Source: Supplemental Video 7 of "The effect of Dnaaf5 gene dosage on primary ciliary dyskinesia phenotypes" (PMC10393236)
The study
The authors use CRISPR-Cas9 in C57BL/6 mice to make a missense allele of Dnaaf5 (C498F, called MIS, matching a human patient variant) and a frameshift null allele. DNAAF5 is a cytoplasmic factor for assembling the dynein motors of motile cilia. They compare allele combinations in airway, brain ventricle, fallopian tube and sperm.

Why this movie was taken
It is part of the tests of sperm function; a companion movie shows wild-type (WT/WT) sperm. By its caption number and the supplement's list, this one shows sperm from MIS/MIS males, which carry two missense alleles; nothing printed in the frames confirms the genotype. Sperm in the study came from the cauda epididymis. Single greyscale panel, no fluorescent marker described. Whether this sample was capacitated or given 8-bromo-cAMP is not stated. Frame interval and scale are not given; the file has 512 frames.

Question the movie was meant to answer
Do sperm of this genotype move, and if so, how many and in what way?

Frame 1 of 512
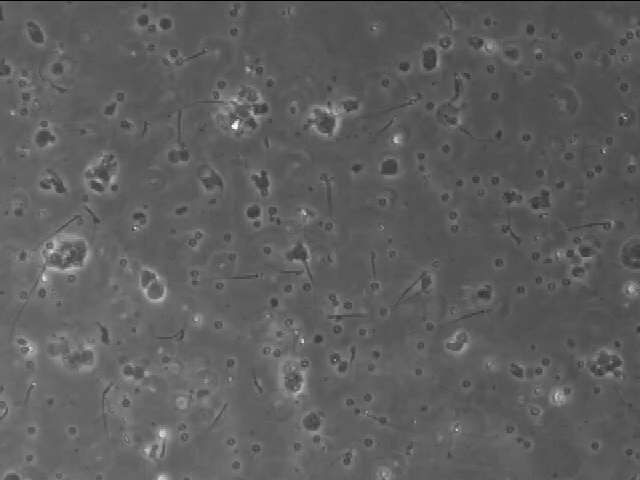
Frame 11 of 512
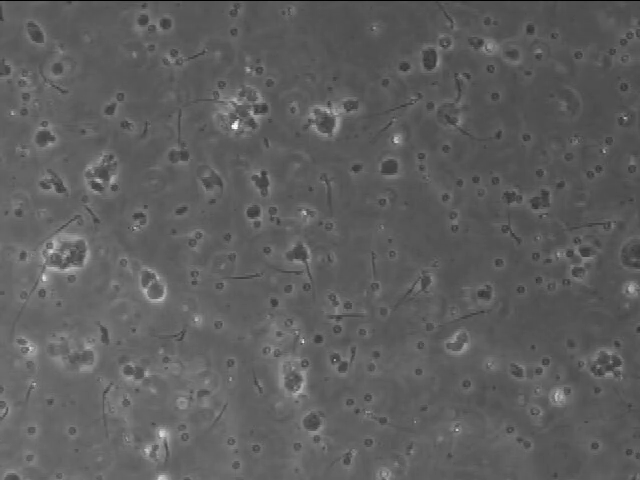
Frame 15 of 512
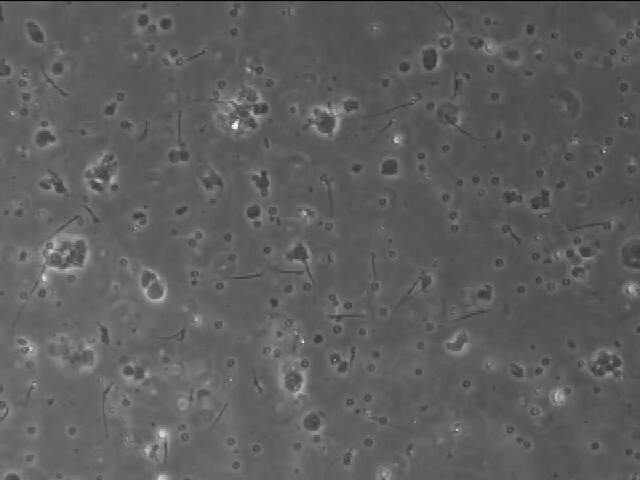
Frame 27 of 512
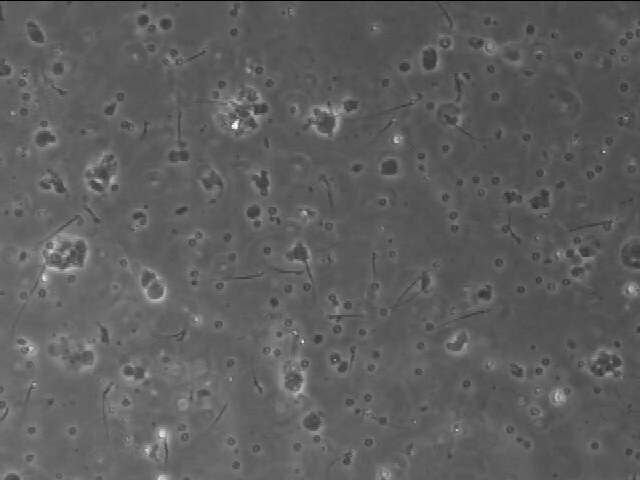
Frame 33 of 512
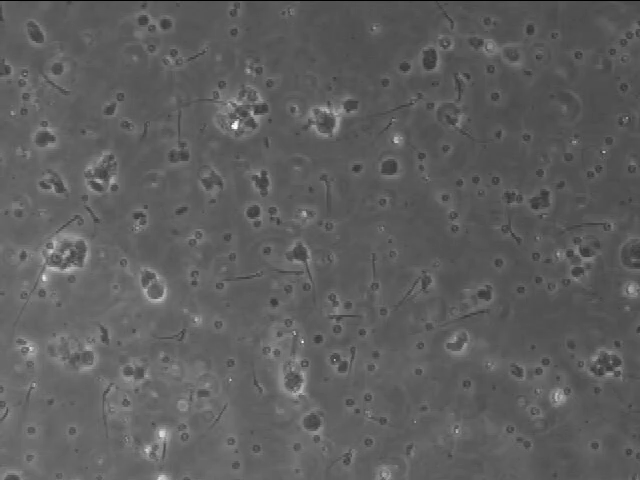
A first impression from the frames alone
Two weak beaters seem to bend to one side only, from straight to one curve and back. In every sampled frame where these two flagella are bent, the curve opens toward the same side; between bends they are nearly straight, and I see no clear opposite bend. The earlier notes treated the weak strokes as small versions of a normal alternating beat. Established: a normal beat alternates dynein activity between opposite sides of the axoneme. Inference: here perhaps only one side reaches the threshold for sliding, and elastic recoil supplies the return. That would be a defect in bend symmetry as well as amplitude, and could arise if scarce arms are unevenly loaded or if one bend direction needs more motors. In the hook-headed cell the bend appears to open toward the hook, but head detail is marginal.

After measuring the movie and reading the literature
Weak mutant sperm tails mostly keep one curve
In one movie of Dnaaf5-mutant mouse sperm, two weakly moving tails do curve to one side only, but four tails that barely flex do the same, so a fixed resting curve explains the bias at least as well as a beat driven from one side.

Tests that would decide the mechanism cannot be run on this movie: ATP depletion, and electron microscopy by doublet number. So the cause is inferred.

Do two weak MIS/MIS sperm bend to one side only, as they might if scarce dyneins reached threshold on one side of the axoneme?

One-sidedness holds for 2 of 2 named tails. The central tail has no frame bowed the other way by more than 0.3 px, and the hook cell has 2 of 512 (3 and 22 with other tracers). Rows resolve only about 2 px, so small reverse bends could be missed.

The stroke described, straight to bent and back, holds for 1 of 2. The central tail becomes slowly more bowed and tilts, 1.0 to 2.0 px over the movie, with only small relaxations. The hook cell does bend and straighten, mainly in the first half.

The most useful control lies in the same field. Four of four barely flexing tails keep one sign of curvature throughout. One sign is therefore what a curved resting tail shows with or without motor strokes. A tethered wild-type tail bends strongly both ways, which shows that reversal is visible in this kind of movie, but it is one cell.

Some results go against a simple reading. Other wobbling mutant tails differ: one bends both ways (328: 170 frames against 134), two mostly one way, and the far-right tail changes sign as it tilts. So one-sidedness is not a rule for weak mutant tails, and neither is a dominant fixed curve. The ends of the central tail also jitter more than typical particles, so it is not perfectly passive or it is loosely held.

I favour a curved resting shape with slow roll or creep, and weak oscillation in the hook cell (65%). It fits the strongly reduced arms in Fig. 4 and the axoneme defects in Supplemental Fig. 6. One-sided motor action remains possible for the hook cell alone (7%).

The paper calls these sperm immotile, plots 1.35% motile, and in what I read says nothing on bend direction. The nearest opened work, PMC8159377, already describes curved mean shapes in tethered mouse sperm, and PMC4354980 shows that tails look linear edge-on. What is left is a small, expected instance in nearly motionless Dnaaf5-mutant tails, from one movie.

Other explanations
1. One-sided dynein stroke with elastic recoil, 7%. For: hook cell goes bent to near straight and rarely crosses zero (2-22 of 512 frames). Against: central tail does not cycle; still tails have the same bias; another wobbling mutant tail (328) bends both ways. Not tested by doublet.
2. Roll of a planar curved tail bringing its curve into view: about 35% as the cause of the central creep, compatible with the main explanation. For: monotonic change with tilt; a sign change in the far-right tail as it tilts. Against: roll not measured.
3. Flow, settling or loosening attachment as a contributor, about 30%. For: tails wobble at one end while the other is nearly fixed (328, 309, 410). Against: median net particle drift only 0.1 px.
4. Compression and row doubling as the source of hook-cell motion, 10%. For: 2 px row steps. Against: motion is sustained and uncorrelated with the common jitter (-0.04). The ~15-frame period of the central cell is shared with debris and is half the 30-frame key-frame spacing, so it may be codec.
Rivals 2-4 can coexist.

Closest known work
Nearest: PMC8159377 (opened in part). Tethered mouse sperm, WT and KO: time-averaged tail is curved (anti-hook in midpiece, pro-hook in principal piece); asymmetry called well known. Same: one-sided mean shape. Differs: beating cells at high resolution, no dynein-assembly defect. Left as new: only the same kind of offset seen in nearly motionless Dnaaf5 MIS/MIS tails.
PMC7909641 (opened in part): human dynein-preassembly mutants, immotile sperm flagella, arms lost. Bend direction not described in the passages read; no DNAAF5 sperm in the cohort.
PMC4354980 (opened in part): mouse waveform asymmetry; tail looks linear when its beat plane turns edge-on.
Not opened, search openings only: PMC5680276 (mean curvature v second harmonic in human sperm), PMC4168999 and PMC4518894 (HEATR2 and arm assembly), PMC6249098 and PMC10023559 (one-sided dynein activity, asymmetric axoneme).

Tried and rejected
First tracer gave opposite curvature in 49 central frames and 67 against 181 hook frames; both traces jumped to other objects or lost the tail. A path tracer gave the opposite sign for the hook cell because the trace ran into the head; it also failed on the top cell and on late far-right frames. A follower was noisy on the tails at (105,400), (470,318) and (215,102), the last with mixed signs (347 and 104 frames); tail 470 was retraced cleanly in a check, the other two dropped. Top cell: mostly one sign with a reversal near frames 105-118 and 12 of 140 frames negative; lower end unreliable, not counted. In my first draft I said central flicker largely follows field jitter; amplitudes in a check do not support that, so I withdrew it. No Hz values: frame interval unknown.

